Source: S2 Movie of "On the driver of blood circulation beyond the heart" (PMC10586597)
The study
The authors use the flat vitelline (yolk) vessel network of three-day-old white leghorn chick embryos (about Hamburger-Hamilton stage 18-20) to ask what forces act on blood in vessels. The embryo is exposed by opening the blunt end of the egg and is kept at about 37 °C in an onstage incubator. To arrest the heart, 10-30 µl of 3 M potassium chloride is injected directly into it.

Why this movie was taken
It belongs to the description of blood in a vein around cardiac arrest. The region of interest is the midpoint of the anterior or posterior vitelline vein (which one is not stated). White LED light, 32x objective, colour camera; no fluorescent marker, and red blood cells serve as natural tracers. It is a single view: the opening is labelled as the living embryo, later parts as postmortem, with a printed clock counting from euthanization (12:15 in the last frame, apparently min:s). Playback rate is not stated. Scale bar 100 µm.

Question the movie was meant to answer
How does blood in this vein behave before and after the heart is arrested, and does that behaviour change with time?

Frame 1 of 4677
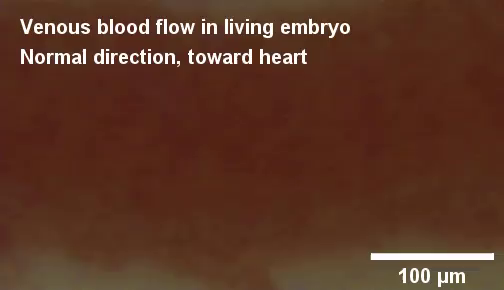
The vitelline vein carries oxygen- and nutrient-bearing blood from the yolk sac back to the embryo's heart, completing a loop that vitelline arteries and a capillary plexus feed. At this stage, from other work, the heart is a looped tube beating about two to three times a second, the vein is essentially endothelium with little supporting muscle, and the blood holds mostly primitive, nucleated red cells. Those cells' haemoglobin absorbs light, so blood fills the field as a dark column nearly 200 µm wide, bordered by paler yolk-sac tissue; a gap in the lower border may be a small tributary entering.

In the usual account, the heartbeat supplies the pressure that drives venous return. Potassium chloride will depolarize the heart muscle and stop it, testing whether blood halts at once or whether something else still moves it: residual pressure, recoil of stretched vessels, gravity, or forces arising in the vessel itself.

For now the embryo is labelled alive, with blood heading toward the heart. The vein is broad and well filled, and individual red cells blur into a faint mottle, consistent with fast, crowded flow, though soft focus and compression would also hide them. One frame cannot show direction or speed.

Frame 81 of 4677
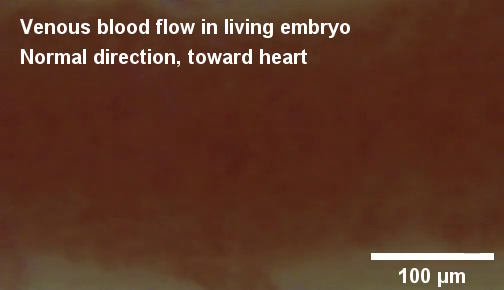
The vein keeps carrying blood at an apparently steady filling, the baseline against which cardiac arrest will be judged. Its width and borders hold constant, with no visible swelling or narrowing. That fits a venous side where the capillary plexus has damped much of the heart's pulse, though the sampled frames could miss small beat-linked changes.

The red-cell mottle differs each time and no patch can be followed, as expected if fresh cells replace those in view between samples; compression flicker could contribute, so neither speed nor direction can be read here. Along the lower wall the blood stays paler and patchier than in the core, probably because light crosses a shallower column of blood near the edge of a rounded vessel, perhaps with fewer cells there too. The gap in that border persists, which strengthens the case for a tributary, but inflow through it is not resolved.

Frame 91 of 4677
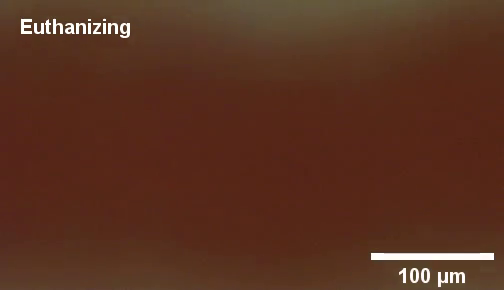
The embryo is now being euthanized, according to the label, so the heart is receiving, or about to receive, potassium chloride, though neither the injection nor the heart is in view. High extracellular potassium depolarizes cardiac muscle and holds its sodium (and eventually calcium) channels inactivated, so the pacemaking and conducted beats fail; whether they have failed yet cannot be told here.

The vein remains full of haemoglobin-rich blood, so it has not emptied or collapsed. Its whole outline has shifted sideways relative to the view, bringing the upper border in, and both borders have blurred. That points to the vascular bed being nudged and leaving focus, probably through handling or needle entry, or to a cut in the recording, rather than to constriction. The red-cell mottle has also faded, but defocus explains this, so it says nothing about stasis. Calibre and flow cannot be compared with the living baseline until focus returns.

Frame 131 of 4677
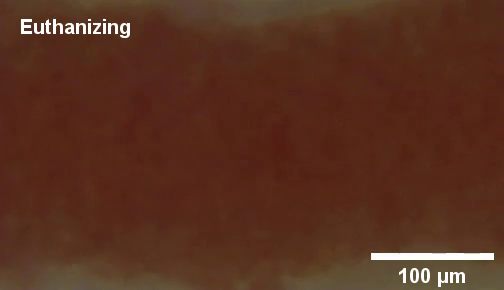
The vein has come through this stage of the euthanasia still full, at close to its living calibre. As focus returns, both borders reappear roughly 200 µm apart, with the gap in the lower border still in place. That supports the earlier reading that the bed was displaced rather than constricted, and nothing suggests that blood has drained away or dammed up.

The vessel drifts in and out of focus more than once before settling somewhat. The yolk-sac membrane lies on soft, fluid yolk, so handling or injection at the heart would probably rock this distant vein too, though refocusing or cuts in the recording could look similar.

The red-cell mottle is back, confirming that its loss was optical. No part of its pattern survives from one sharp moment to the next, even allowing for a shift, so the cells are probably still being swept along rather than standing still. Focus changes and cuts leave some doubt, and neither speed nor direction can be read. Whether potassium has stopped the heart yet is not shown.

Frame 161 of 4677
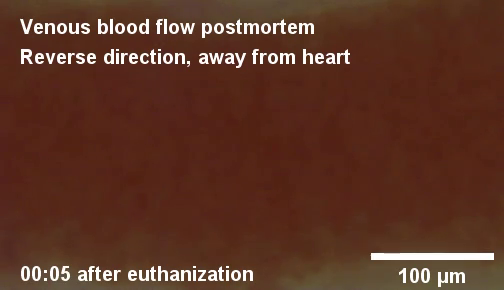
The blood in this vein slows sharply and then reverses within a few seconds. The red-cell pattern can now be followed: in the vessel core it moves toward the heart at about 45 µm/s in the second second after euthanization, at only about 8 µm/s by 3 s, and away from the heart at about 17 µm/s between 3 and 5 s. The lower border and its gap stay in place, so the blood is moving rather than the bed, and the labels agree in direction.

Inertia cannot explain several seconds of flow, because viscosity should stop blood in a vessel this narrow within milliseconds. Something must still be pushing. Pressure left in the arteries and capillary plexus, draining through the vein, would probably explain the forward phase, as might a few residual beats. Reversal requires the gradient along the vein to flip. Potassium contracture of the heart or the injected volume could raise pressure at the cardiac end, with no mature valves to prevent backflow; gravity, wall recoil or vessel-generated forces remain possible.

The vein stays full without clear narrowing, so its own collapse is not visibly expelling blood.

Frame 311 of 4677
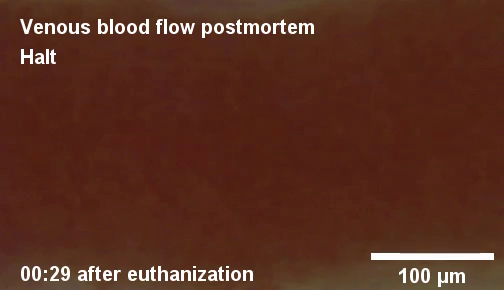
The backflow away from the heart builds and then dies away smoothly. Red cells in the core speed up to about 50 µm/s by 8-11 s, slow to about 25 µm/s at 18 s, and are down to about 7 µm/s when the label changes from reverse (28 s) to halt (29 s). Early in this phase cells near the lower wall lag those in the core, as expected of blood dragged by a fixed wall. The slow, continuous decay over some 20 s is hard to credit to the injection jolt alone, and better fits stored pressure relaxing through a compliant, high-resistance network.

The vein has taken in blood during the backflow. Its column widens slightly, from roughly 190 to 195-200 µm, its core darkens, and the pale margins shrink, especially along the lower wall. That fits a soft-walled vein filling from its cardiac end, with runoff into the plexus slower than inflow, although focus or exposure drift could add to it.

The labelled halt is therefore a near-stop reached by steady deceleration. The pressures at the two ends of the vein appear to be evening out, but the blood has not quite stopped.

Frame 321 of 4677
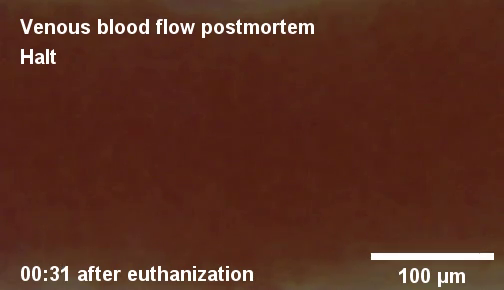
The blood is labelled as halted at 29-31 s, but it is still creeping away from the heart. The red-cell pattern keeps its form from moment to moment while sliding at about 7, then 5 µm/s, with the border and its gap almost fixed. Core and margin now move at nearly the same low speed, so little shear remains.

This slow approach to zero suggests that the driving pressure is running down gradually rather than being cut off. In other circulations, arrest can let arterial and venous pressures converge: in pigs after barbiturate arrest they met within about 30 s, but after ventricular fibrillation the gradient stayed reversed (PMC12495131). The outcome thus depends on how the heart is stopped, and a reversed gradient after arrest has a precedent. The vein fits a near-balance, staying full with no clear further change in width or darkness, so the slight filling during backflow has neither continued nor drained away.

Whether the blood will come to complete rest, and for how long, cannot be told yet.

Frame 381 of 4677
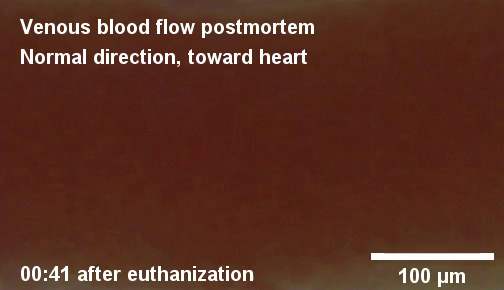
The blood passes smoothly through rest and starts back toward the heart. Its red-cell pattern slows from about 4 µm/s away from the heart at 32 s, is nearly still between about 34 and 38 s, and creeps heartward at about 3 µm/s by 40 s, while the label still reads halt. The label changes to heartward flow by 41 s. The halt is thus the slow turning point of a continuous change in velocity, with only a few seconds below about 1-2 µm/s, and the restart itself is seen.

A passive network at full equilibrium should stay still, so pressures had not settled to a common value. The gradient along the vein changed sign gradually, with no jolt or step that would suggest a heartbeat at this sampling. Relaxation of a potassium-contracted heart could lower pressure at the cardiac end, letting blood stored in the plexus drain forward. Redistribution within the network, gravity, or a force generated in the vessels are also possible.

The vein shows no clear narrowing, so squeezing by this segment's wall is not evident.

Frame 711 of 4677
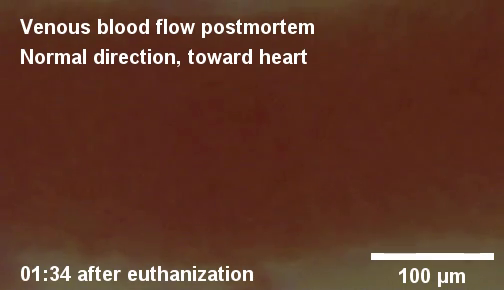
The vein is draining toward the heart and its blood is accelerating. Red cells in the core speed up steadily, from about 5 µm/s at 41 s to about 30 µm/s near 70 s and nearly 40 µm/s by about 88 s. The core moves as a broad plug while cells nearer the lower wall lag, as expected for crowded blood in a fixed tube.

Over the same time the vein gives back the blood it took in during the reversal: the pale margin along the lower wall widens, the column lightens, and its width falls slightly, from about 197 to 190 µm. That is roughly its living state, so a compliant vein probably stored blood during backflow and is now letting it go, with outflow slightly exceeding inflow from the plexus.

Nearly a minute of smooth acceleration makes a single stray heartbeat an unlikely cause. It is also more than a simple recoil of this segment would give, since passive discharge should be fastest at the start and then fade. Either the pressure at the cardiac end is still falling, as in a slowly relaxing heart, or the upstream network is building its push; gravity or a vessel-generated force remains possible.

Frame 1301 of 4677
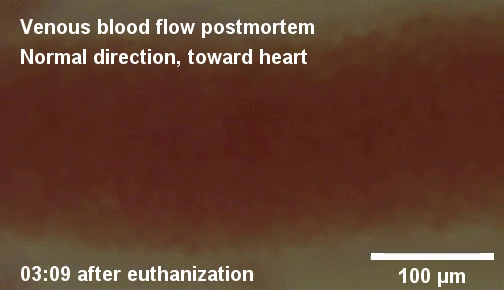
The vein is now losing blood volume while its blood moves toward the heart, from 94 s to 189 s after euthanization. Both borders close in gradually, the upper one most clearly, and the blood column narrows from about 190 to roughly 155-160 µm. The bed also shifts sideways, but displacement alone would not bring the borders together. If the vein stayed round, it would have lost about 30 per cent of its cross-section.

Red cells in the core still run heartward, at nearly 50 µm/s by about 2 to 2.5 min, slightly faster than at the start of this interval; after that they can no longer be followed. Flow was therefore not fading while the vein began to narrow. With the heart presumably stopped, outflow probably exceeds supply from the plexus, and the stretched wall recoils as pressure falls, squeezing stored blood onward. Active constriction seems less likely in so thinly muscled a vein, but is not excluded.

The core stays dark, so red cells still pack the remaining lumen. The lower-border gap is no longer distinct, perhaps because the tributary has emptied or moved out of view.

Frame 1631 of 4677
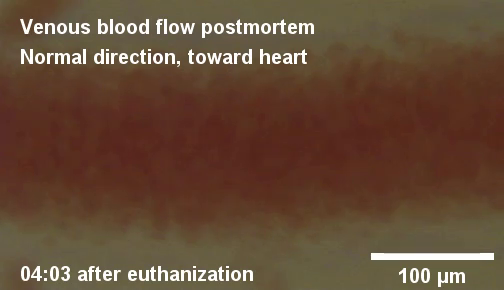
The vein loses blood faster as its contents move toward the heart, the direction labelled from 189 to 243 s. Both borders of the red-cell column close in, taking it from about 155-160 to roughly 120 µm. That is about 0.7 µm/s, twice the rate of the previous minute and a half. If the vein stayed round, the column would now have well under half its living cross-section.

Outflow probably still exceeds supply from the plexus, with recoil of the thin wall following the falling pressure. The narrowing speeds up, whereas a simple passive discharge should taper off. Slow contraction of the wall, a falling supply from the plexus, or a growing pull from the cardiac end could therefore contribute.

The margins have become ragged and granular, and the core begins to lighten slightly, so light is meeting a little less haemoglobin there. Red cells may be withdrawing from the wall and leaving a plasma layer, so the column could narrow more than the vessel itself. The coarser mottle appears with a sudden sharpening of focus near 210 s, so it does not show slower cells; their speed cannot be followed in this interval.

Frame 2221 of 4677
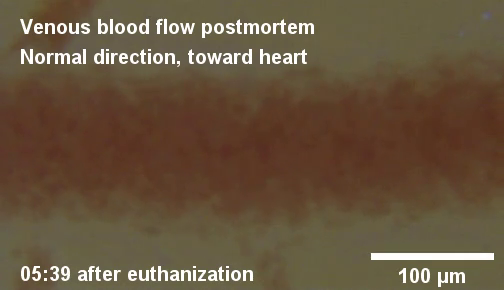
The vein is still draining toward the heart, from 243 to 339 s, but it is losing volume more slowly. The red-cell column narrows only from roughly 120 to about 100 µm, against a larger loss in about half the time before. Narrowing now tapers, as expected when elastic recoil runs down, although a weakening contraction could taper too.

Red cells in the core can be followed again, on average, and run heartward at about 90 µm/s near 4.5 min, easing to about 75 µm/s by the end. This is faster than the roughly 50 µm/s of the second minute, but through a narrower vein, so if the vein stayed round the volume carried at 4.5 min was not much changed and then began to fall. The rise in speed alone need not mean a stronger push.

The core continues to lighten, with its light absorbance falling by about a third. Light is meeting less haemoglobin, probably because the vein is flattening as its pressure falls, or because fewer red cells accompany the plasma. Flattening would mean width alone understates the volume lost. Faint blood-filled branches show beside the vein, so the neighbouring bed is not empty and could still supply it.

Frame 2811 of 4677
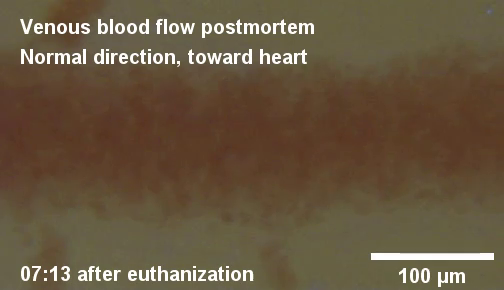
The vein has almost stopped shrinking, yet its blood keeps moving toward the heart at a nearly constant speed, from 339 to 433 s. Red cells in the core run at about 75-80 µm/s throughout, measured on average because single cells jump too far between moments to follow. The red-cell column stays about 100 µm wide while the whole bed drifts slightly, so the taper noted earlier has reached a plateau. Supply from the plexus now roughly matches outflow, and recoil of this segment can contribute little. The remaining push must come mostly from elsewhere: slow discharge of the plexus or arteries, gravity, or a force arising in the vessels.

Width may hide some loss, because the core lightens a little more. The vein could be flattening further, or carrying fewer red cells per volume of plasma. The side branches remain filled with blood, so the neighbouring bed still holds a reserve. For a minute and a half, then, flow neither surges nor fades clearly, which needs a store that is large relative to what leaves it or a push that is being renewed.

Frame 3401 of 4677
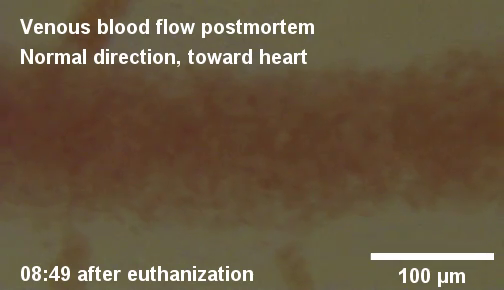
The vein holds its width while its heartward flow begins to slow, from 433 to 529 s. The red-cell column stays about 100-105 µm wide, so the plateau has now lasted some three minutes. Average core speed slips from about 75-80 to about 60-65 µm/s, although the pattern is only weakly trackable here. With calibre steady, that means less blood passes each second, as expected if a finite upstream store is running down.

The core lightens only marginally over this interval, so the blood column is not thinning much further. The patchy look with light gaps among the cells appears suddenly at about 510 s, when focus sharpens and the bed is displaced. It reveals individual red cells and the plasma between them better rather than showing a new loss of cells.

The side branches remain filled as the bed shifts, so some upstream blood is still available. Because this segment is neither narrowing nor clearly emptying, the push must come from elsewhere. Slow discharge of the network fits the fading best, but gravity or a weakening vessel-generated force is not excluded.

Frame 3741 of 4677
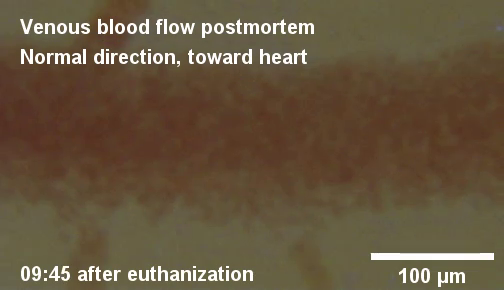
The vein keeps its shape while its heartward flow fades, from 529 to 585 s. The red-cell column stays about 105 µm wide and the core no longer pales, but average core speed falls from about 60-65 to about 40-45 µm/s. The vein therefore looks steady without being in a steady state: at constant calibre it passes roughly a third less blood each second by the end of this minute.

Inflow from the plexus must be falling together with outflow, because little blood accumulates or is squeezed out here. That is how a discharging network with a nearly full conduit would behave. A decline in gravity-driven flow as levels even out, or a weakening force in the vessels, would look similar. Sharpness dips and returns over this minute, so the patchiness among the red cells varies with focus and does not mark loss of cells.

The side branches keep their blood as the bed drifts along the vein's axis, so the surrounding network could still be the source.

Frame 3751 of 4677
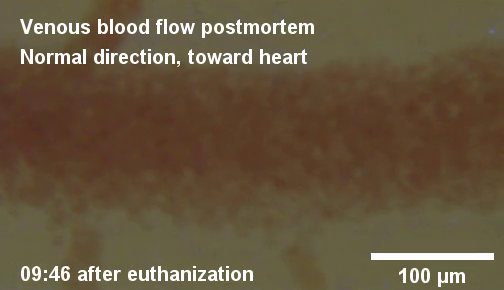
The vein's calibre and filling do not change over this second or so, with blood labelled as moving toward the heart at 586 s. The red-cell column keeps its width and darkness, and the side branches stay filled, so there is no sign of a sudden squeeze, surge or emptying in this segment.

The side branches have together slipped several micrometres along and across the vein's axis, which means the whole bed is moving. Any apparent cell movement has to be corrected for that drift before being called flow.

The light and dark granules in the core do not keep a recognisable pattern even allowing for the drift. At the roughly 40-45 µm/s measured over the preceding moments, red cells would advance some 70 µm, several cell diameters, between these two views, so most of the pattern should be replaced. Continued flow at about that speed therefore fits, although this pair of moments alone does not prove it, and its driving force remains open.

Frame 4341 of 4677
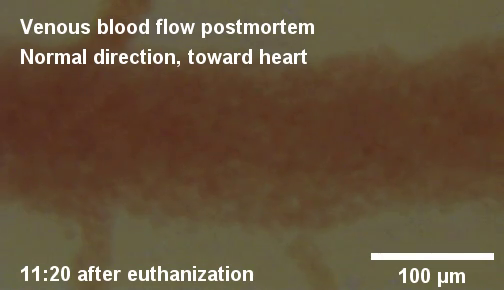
The vein regains a little blood while its flow toward the heart keeps fading, from 586 to 680 s. Core speed, corrected for drift of the bed, falls from about 40 to about 20 µm/s. From about 610 s red cells along the lower margin come to rest and hold their positions, while the core still streams past them. By the end this still band is roughly 20-30 µm deep, along the wall that carries the two tributary mouths. Flow near a wall is slowest and exerts least shear, so cells can lodge or clump there first as the push weakens.

The red-cell column widens slightly, from about 105 to 110-112 µm, and its core darkens modestly. Slower outflow would let cells collect, as would back-pressure at the cardiac end, wall relaxation or continued upstream delivery. Simple emptying of this segment cannot explain even this small refilling, though discharge from elsewhere in the network could.

The side branches look more continuous with the vein, supporting my earlier reading of tributaries. Their texture is about as still as that of the surrounding tissue, so no flow through them is detectable, and the moving core is probably fed mainly from farther along the vein.

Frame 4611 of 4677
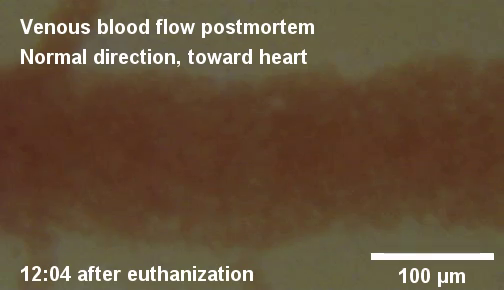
The blood in this vein comes close to a standstill, although its label still gives flow toward the heart from 680 to 724 s. Red cells in the moving part of the column slow from about 20 µm/s to 5-7 µm/s by 710 s and to around 3 µm/s by 724 s, after allowing for movement of the bed. Cells along the lower margin stay where they are, so the moving stream occupies mainly the middle and the opposite side of the vein.

The column is barely wider, from about 112 to 115 µm, and well below its living width; part of its apparent breadth near 710 s comes from softer focus. The slight gain in darkness continues, so red cells still collect as the flow stalls. A filling segment takes up blood, so its own recoil cannot be the present push. The remaining creep must come from elsewhere in the network, gravity or a vessel-generated force, and whichever it is has nearly run out.

Between 710 and 718 s the whole bed shifts abruptly across and along the vein's axis. Its branches move with it, so this is displacement or reframing rather than a surge of blood.

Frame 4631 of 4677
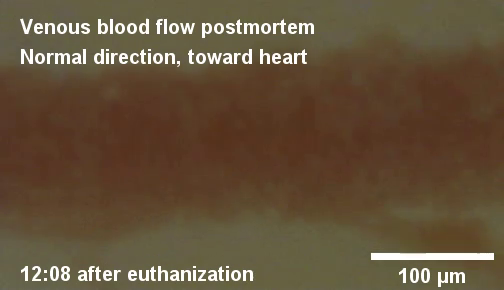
The vein is still connected to blood-filled tributaries about twelve minutes after euthanization. As the field jumps sideways off the vein at 726 s, two branches, very roughly 20-30 µm wide, are seen opening into its lower border. They look paler than the vein, as a shallower column of red cells should. By 728 s the field lies some 130 µm farther along the vein on the side away from the heart, that is upstream for heartward flow, where another blood-filled vessel appears to merge at an acute angle. Such branches hold blood that could supply the vein without a heartbeat, though these few views cannot show whether it moves.

The jumps and return look like stage movement, which supports reframing as the cause of the abrupt shift at 710-718 s. A pale spot near the upper border moves with the bed, so it is probably fixed tissue rather than a travelling cell. Because a different stretch is now in view, its width cannot tell us whether the vein is still gaining blood. The jumps also prevent the red cells from being followed, so flow in these seconds rests on the label.

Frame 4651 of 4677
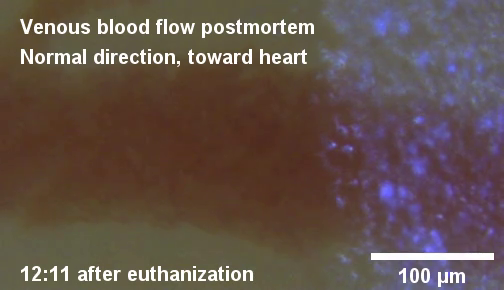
The vein remains a continuous, blood-filled channel along the further stretch that comes into view between 728 and 731 s, so blood has not retreated into isolated pockets or left this part empty. Its haemoglobin-rich column is roughly 110-140 µm wide here, and another blood-filled branch lies close to its upper border. This adds to the evidence that the vein still has connected reserves, although no movement in the branch can be seen.

The bright specks that appear probably lie on or in the overlying surface, or are tissue granules scattering oblique light. They cover vein and neighbouring tissue alike, end at an edge that ignores the vessel wall, and hold position within the 731 s view. They are therefore not tracers of plasma, nor evidence that cells have lysed or clotted.

Because the field has moved again, differences in width along it are not refilling or drainage. Flow toward the heart is still only labelled, and its driver stays open.

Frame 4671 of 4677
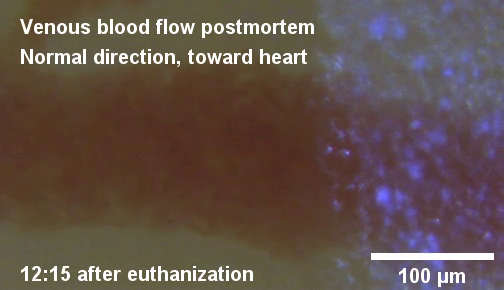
The vein ends this sequence still full of red cells, which creep toward the heart at only about 2-3 µm/s a little over twelve minutes after euthanization. The pattern in the core keeps its form between 731 and 735 s and moves slightly further than the borders, branch and overlying specks, which all shift together. The difference is small but repeated, and its direction matches the label. The vein shows no clear narrowing, refilling or paling, and the branch near its upper border stays filled.

The whole bed slips about 4 µm along and across the vein's axis. The bright specks keep their arrangement and move with the vein's borders, including those overlying the blood. This supports placing them on or in the overlying tissue, since specks carried in blood would move relative to the wall.

Across the movie, velocity reversed, passed smoothly through zero, rose heartward for several minutes and then faded almost to rest. That argues against a uniformly decaying emptying of this segment, but the long final fade fits a finite store or weakening push running down. The frames do not separate redistribution from the wider network, residual heart activity, gravity or a vessel-generated force.

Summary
The vitelline vein returns blood from the yolk-sac plexus to the embryonic heart, normally under pressure generated by the heartbeat. In life it was a haemoglobin-dark column about 190 µm wide. After potassium chloride, which should stop the heart by depolarizing its muscle, the red-cell pattern in the core can be followed for much of the movie. Heartward flow fell from about 45 to 8 µm/s within about 3 s and reversed. Backflow peaked near 50 µm/s at about 10 s, faded smoothly through zero at about 36 s, and turned heartward again. Heartward speed rose to about 40 µm/s by 88 s and about 90 µm/s by 4.5 min, stayed near 75-80 µm/s until about 7-8 min, then faded to about 20 µm/s at 680 s and 2-3 µm/s at 735 s. The smooth change of sign implies that the pressure gradient along the vein flipped gradually, perhaps as the heart contracted and relaxed or the network redistributed its blood.

The vein filled slightly during backflow, returned to its living width, then narrowed to about 155-160 µm by 189 s, 120 µm by 243 s and 100 µm by 339 s while its core lightened. That probably reflects recoil of a thin, compliant wall as pressure fell. Width then stayed near 100-106 µm until 586 s and recovered only to about 115 µm by 724 s, as the core darkened a little and red cells along one margin came to rest.

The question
Largely answered for behaviour, not for cause. Blood is labelled heartward in life (frames 1-81), when it is too fast or too thinly sampled to track. It reverses (by frame 161), slows to a brief turning point (zero near frame 357, within the labelled halt), resumes heartward flow (from about frame 377), runs for minutes, and fades almost to rest by frame 4671. Directions measured from the red cells agree with the labels, except that blood still creeps during much of the labelled halt. Speed is untrackable from about 150 to 250 s and only weakly measured around 7-9 min. The heart is out of view, so its arrest is unconfirmed. The movie does not identify the driving force; network recoil and redistribution, residual heart activity, gravity and vessel-generated forces all remain possible, though the final decline fits a finite store or weakening push.

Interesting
1. The reversal and restart form one smooth curve through zero, with no steps that suggest beats at this sampling, and heartward flow then accelerates for a minute or more. A slowly relaxing heart or redistribution in the network could do this. Confidence is high for the velocity curve and low for cause. Measure pressure at both ends of the vein while filming the heart, and clamp the cardiac end in some embryos.

2. As the column narrowed, its margins became ragged and its core lightened, continuing briefly at constant width. The vein may flatten, or red cells may withdraw from the wall and leave plasma. Confidence is moderate for the lightening and low for cause. Label endothelium and plasma with separate fluorescent markers and image the cross-section by confocal or optical coherence tomography.

3. Late in the movie red cells along the wall with the tributary mouths stopped while the core still streamed, and the two side branches held blood without detectable flow. Stasis may begin at the wall and in branches, with the core fed from farther along the vein. Confidence is fairly high for the still band and moderate for the branches. Track labelled red cells in branch and vein, then occlude individual branches.

